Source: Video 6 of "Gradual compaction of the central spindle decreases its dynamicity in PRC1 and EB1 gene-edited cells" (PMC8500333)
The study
The authors film dividing hTERT-RPE1 cells carrying fluorescently tagged spindle proteins and use FRAP (bleaching a small spot and watching whether fluorescence returns) to measure how bound proteins exchange at the central spindle, where antiparallel microtubules overlap.

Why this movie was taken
It is the FRAP example for KIF4A, a plus end-directed kinesin recruited by the microtubule crosslinker PRC1. Cells stably express extra KIF4A-mGFP (green), introduced by lentivirus; they also carry mCherry-PRC1 at its own locus, not shown here. No drug is applied during filming; cells were synchronised beforehand with thymidine. Left panel: a late anaphase cell; right panel: a telophase cell. A spot of about 0.6 µm radius in the overlap region is bleached with a 488 nm laser. Arrowheads point to the targeted region; they are white in the first frame and yellow in the last, and the colour change is not explained. Spinning disk confocal, one frame every 2 s, clock 00:00 to 00:58 (min:s). Scale bar 10 µm.

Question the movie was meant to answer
Does KIF4A fluorescence return to the bleached spot at each of these two stages, how much and how quickly?

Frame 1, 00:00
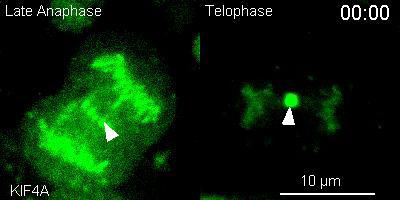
KIF4A is shown at two successive stages of the machinery that separates daughter cells. After chromosomes part, antiparallel microtubules overlap midway between them and PRC1 crosslinks them. From other work, PRC1 recruits KIF4A, which walks to the plus ends and slows their growth, keeping the overlaps short; KIF4A also binds chromatin.

In the late anaphase cell, KIF4A-mGFP coats both separated chromosome masses and forms a thinner, uneven band between them, probably bundled overlaps lying side by side. The haze through its cytoplasm suggests a soluble pool that could supply replacement motors. In the telophase cell, the midzone KIF4A is gathered into one compact focus, consistent with furrow ingression having pressed the bundles together, while the flanking chromatin carries a weaker signal. Little cytoplasmic haze shows there, but display settings may differ, so brightness cannot be compared between cells.

Both targeted sites still hold fluorescent KIF4A, so this looks like the state before bleaching. Bleaching will darken the motors there without removing them. Fluorescence will return only if unbleached KIF4A arrives, by exchange with the soluble pool or by movement along the microtubules. If the motors are held in place, the spot should stay dark.

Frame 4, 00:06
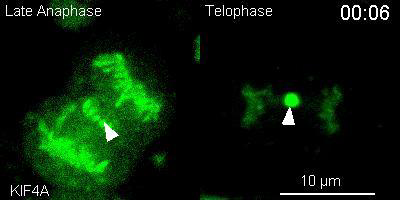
Neither targeted site has visibly bleached by 6 s, so these frames act as a baseline and say nothing yet about exchange. In the telophase cell, KIF4A stays in one compact focus of steady size, about 1.5 µm across, and steady position between the two chromatin masses, as expected of tightly packed overlaps. The focus is close to saturated on this display, though, so a small change in motor number could be missed.

In the late anaphase cell, KIF4A along the midzone band holds its brightness, and the untargeted end becomes more distinct mainly because the surrounding haze falls by roughly a fifth. This gives no evidence that more motors are loading there; the thicker look of that end at 00:06 could be overlap bundles shifting into the thin confocal plane. Chromatin-bound KIF4A fades by roughly 15%, and neighbouring cells outside the experiment fade at least as much, so imaging light is the likely cause. This early fading is therefore not evidence that KIF4A is moving from chromatin to the midzone.

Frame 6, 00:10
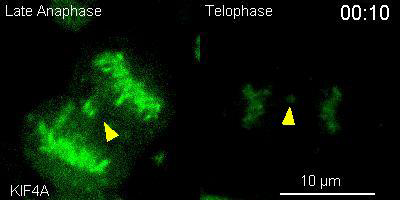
The laser has now bleached KIF4A at both midzones: the overlaps were still labelled at 00:08 and the targeted regions are dark at 00:10, when the arrowheads also change. So abrupt a loss, confined largely to the midzone while most chromatin-bound KIF4A stays fluorescent, fits bleached GFP; the motors and overlaps are presumably still there.

The late anaphase cell keeps fluorescent KIF4A only at the untargeted end of its band, leaving two possible sources for recovery: neighbouring bundles and the soluble pool. The haze around the midzone drops by roughly 40 to 60%, against about 10% on the far side of the chromosomes, probably because soluble motors diffused through the beam; this removes part of the local supply. In the telophase cell, the compact focus was only slightly wider than the bleach spot, so almost all of it is gone and only a faint trace remains. Faint KIF4A between the focus and each chromatin mass, probably motors on the interzone microtubules or in solution, disappears with it, and the chromatin itself dims by about a fifth in this one step. Any substantial recovery there must come from outside the focus.

The thickening seen at 00:06 had evened out by 00:08, so bundles shifting in focus explain it better than steady loading.

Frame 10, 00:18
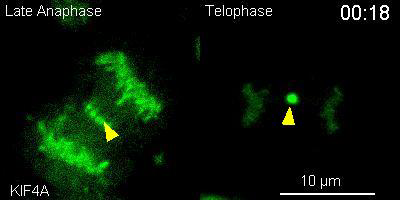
KIF4A is not locked in place at either midzone: fluorescent motors reappear within seconds of bleaching. In the telophase cell, the faint trace at 00:10 is a distinct focus by 00:12 and compact and bright by 00:18, although it is about 1.0 µm across against 1.5 µm before bleaching and carries roughly half its earlier light. It refills where it was before, so the overlap survived the bleach and still has sites for KIF4A. With almost no labelled motor left in the focus, the supply must come from outside it, perhaps from a soluble pool too dilute to show on this display. Flanking chromatin dims by about a fifth over the same 8 s; imaging light could explain that, but motors leaving chromatin could also be part of the supply.

In the late anaphase cell, recovery is just as prompt: KIF4A is faint but measurable at the target by 00:12, and a continuous band reaches it by 00:16 to 00:18. The displayed signal has climbed halfway to its later level within about 3 to 4 s in both cells. Soluble motors rebinding, or lateral spread from neighbouring bundles, could both refill the anaphase target. The untargeted end shows no clear matching loss, which slightly favours the soluble pool. In the same study's PRC1 movie, bleached midzones at these two stages stay depleted, so motor exchange explains this return better than bundles drifting into focus.

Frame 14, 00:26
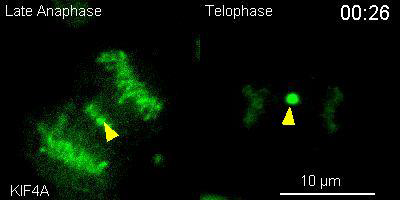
KIF4A keeps reloading onto the bleached overlaps. In the late anaphase cell, the tail of the band at the target condenses into a distinct punctum by about 00:20 to 00:22, where its brightness levels off. By 00:26, some 16 s after bleaching, it is brighter than the untargeted end. A peak at the target, with a dimmer stretch separating it from the rest of the band, is not the falling gradient expected from sideways spread. The midzone microtubules should also run across this band, from one chromosome mass toward the other, so walking would carry motors into an overlap rather than from bundle to bundle. Binding from the soluble pool, perhaps followed by a short walk to the plus ends, therefore fits better. The untargeted end softens slightly and begins to draw in toward the target, so some exchange between bundles or a change in their arrangement remains possible.

In the telophase cell, the focus widens from about 1.0 to 1.2 µm and gains roughly a quarter in total signal, consistent with further loading. Its centre is near display saturation, so this gain is probably an underestimate.

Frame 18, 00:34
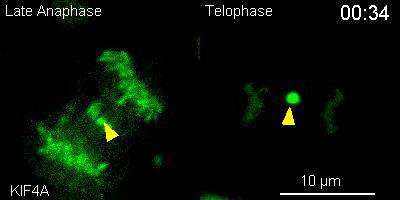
KIF4A at the late anaphase target appears to be nearing a balance between arrival and departure. Its bright punctum persists from 16 to 24 s after bleaching without a further rise, so most of the visible return came earlier. A plateau would not mean exchange has stopped: labelled motors are probably still binding as others leave, and the remaining bleached motors would be invisible. The dim stretch beside the punctum comes and goes, so it is weaker evidence against sideways spread than I suggested at 00:26. The peak still present at the target favours direct binding from the soluble pool.

The midzone itself is also being remodelled. The untargeted end of the band draws in by about 0.2 µm over these 8 s and looks slightly broader, while the target punctum stays put. The furrow pressing overlap bundles together from that side would do this, although outer bundles leaving the focal plane could contribute.

In the telophase cell, the midzone focus stays bright and compact while KIF4A on the flanking chromatin keeps fading. Imaging light could cause that fading, with a fresh supply masking similar loss at the midzone, but near-saturation hides any small change there.

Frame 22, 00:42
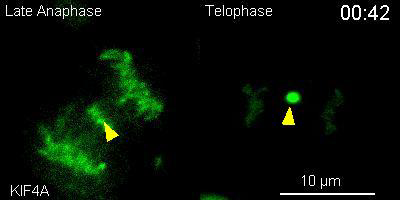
KIF4A now labels the late anaphase midzone as one nearly continuous band, so the bleached overlaps have refilled to at least the level of their unbleached neighbours. From 00:36 the target punctum merges with the rest of the band. By 00:42, 32 s after bleaching, the target is no brighter than before, and chromatin-bound KIF4A has dimmed too, so imaging light or a focus drift explains this better than motors leaving the overlaps. The peak at the target has largely evened out, so this cell no longer clearly separates direct binding from sideways spread.

The band is also shortening: its untargeted end has drawn in nearly 1 µm since bleaching and the bundles there are crowding toward the target. At the same time the two chromosome masses are moving slowly apart. Both fit a spindle that is still elongating while the furrow compacts its midzone, so part of the evening-out may be bundles coming together rather than motors spreading.

The telophase cell, whose focus refilled with almost no labelled motor left inside it, remains the stronger case for supply from outside the overlap. The focus stays compact and bright while its flanking chromatin keeps fading. KIF4A occupancy there is probably near steady state, with motors still turning over unseen, though near-saturation still hides small changes.

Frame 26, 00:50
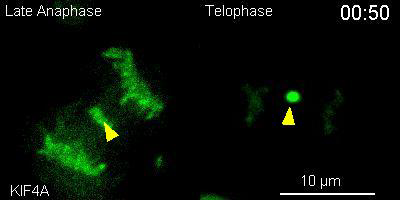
KIF4A holds a near-steady occupancy at both midzones, with no new phase of recovery between 32 and 40 s after bleaching. In the late anaphase cell, the motors still form one continuous band reaching the target, and it looks smoother and at least as bright as at 00:42. The middle of the band is now slightly brighter than the target end. Since the untargeted end has drawn in further, the likely reason is that bundles are crowding together there, although a small bleached fraction still bound at the target would look similar.

In the telophase cell, the focus nearly keeps its size and brightness while KIF4A on the flanking chromatin stays faint. Stable fluorescence at both sites is compatible with balanced binding and release, but it cannot by itself show that turnover continues.

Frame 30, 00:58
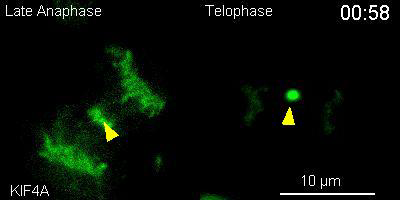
KIF4A stays loaded at both midzones through 48 s after bleaching, with no further clear rise, so the visible recovery was essentially over within the first 10 to 20 s. In the telophase cell, the focus stays bright and compact but ends smaller than it began, about 1.1 µm across against 1.5 µm; its return shows that dense, compacted overlaps still admit new motors. Near-saturation and imaging loss prevent me from saying whether recovery is complete.

In the late anaphase cell, KIF4A still reaches the target, while the untargeted end of the band is broader and has drawn in by about 1.1 µm since bleaching. The chromosome masses have separated by roughly another 0.5 to 1 µm over the same time. The band is therefore probably being compacted by the furrow while the spindle elongates, although the chromatin also softens and one tip fades, so some focus drift is likely too.

Taken together, KIF4A appears mostly mobile at both stages: the overlap persists while its motors are replaced, probably from the cytoplasm. The PRC1 that recruits them stays bleached at these stages in the same study's PRC1 movie, so a motor that exchanges sits on a much more stable crosslinker. Such turnover could let the cell adjust motor number as the spindle compacts. A bound minority remains possible, and exact fractions and rates need intensity traces corrected for imaging loss.

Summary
PRC1 crosslinks antiparallel microtubules between the separating chromosomes and recruits KIF4A, which from other work limits plus-end growth. At 00:00, KIF4A-mGFP marks chromatin at both stages. It also forms an uneven midzone band in the late anaphase cell and one compact focus in the telophase cell, probably overlap bundles gathered by furrow ingression. Both targets stay labelled through 00:08 and are dark at 00:10. Bleaching removes nearly the whole telophase focus, whereas the anaphase band keeps label at its untargeted end.

Fluorescent motors return within seconds. The telophase focus is distinct by 00:12 and bright by 00:18. The anaphase band reaches its target by 00:16 to 00:18 and forms a punctum there by 00:20 to 00:22. Neither site shows a clear later phase of recovery through 00:58. The overlaps therefore persist while their motors are replaced, probably from a soluble pool, although sideways spread remains possible in anaphase. Meanwhile the anaphase midzone is remodelled: the untargeted end of its band draws in by about 1.1 µm from 00:10 to 00:58 as the chromosome masses move slightly farther apart, probably furrow compaction during spindle elongation.

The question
Yes, KIF4A fluorescence returns at both stages, and the movie shows this clearly (00:10 against 00:18 and 00:26). It answers how much and how quickly only in part. On the displayed signal, half of the eventual return comes within about 3 to 4 s in both cells, and it levels off by about 10 s in late anaphase and 16 to 20 s in telophase. The anaphase target regains roughly its earlier brightness and by 00:42 matches its neighbours. The telophase focus becomes bright again but stays smaller, about 1.2 µm across against 1.5 µm, with roughly 60% of its pre-bleach light before any correction for imaging loss. Near-saturation, imaging loss, focus drift and one cell per stage prevent reliable fractions, half-times or a comparison of rates. In the same study's PRC1 movie, late anaphase and telophase midzones do not regain their signal over a similar time, so KIF4A exchanges on a far more stable crosslinker. A bound minority cannot be excluded, and the extra KIF4A could alter exchange.

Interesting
1. KIF4A at both midzones stays within about 10% of its brightness from 00:26 to 00:58 while the chromatin signal falls. Neighbouring cells also dim beside the anaphase cell, so imaging light probably explains much of the fall there. Beside the telophase cell, the one neighbour at the edge of the field does not dim, while the chromatin loses more than half its brightness over the movie, so motors may be moving from chromatin to midzone, or bleached motors back to chromatin. Low to moderate confidence, as that neighbour could be moving into focus; bleach or photoactivate chromatin-bound KIF4A and follow the midzone, with an unbleached control cell.

2. The refilled telophase focus becomes wider along the spindle axis than across it, its ratio rising from about 1.1 at 00:00 to 1.2 to 1.25 by the end. After 00:34 it narrows across the axis while its length holds, so squeezing of the midbody fits better than lengthening overlaps, though tilting is possible. Fairly sure of the shape, unsure of the cause; image PRC1 and tubulin in three dimensions, with unbleached controls.

3. KIF4A-rich projections extend from the anaphase chromatin toward the midzone, clearest at 00:10. They could be trailing chromosome arms or motors on microtubules. Moderately sure they are real structures; co-image histone H2B and tubulin.

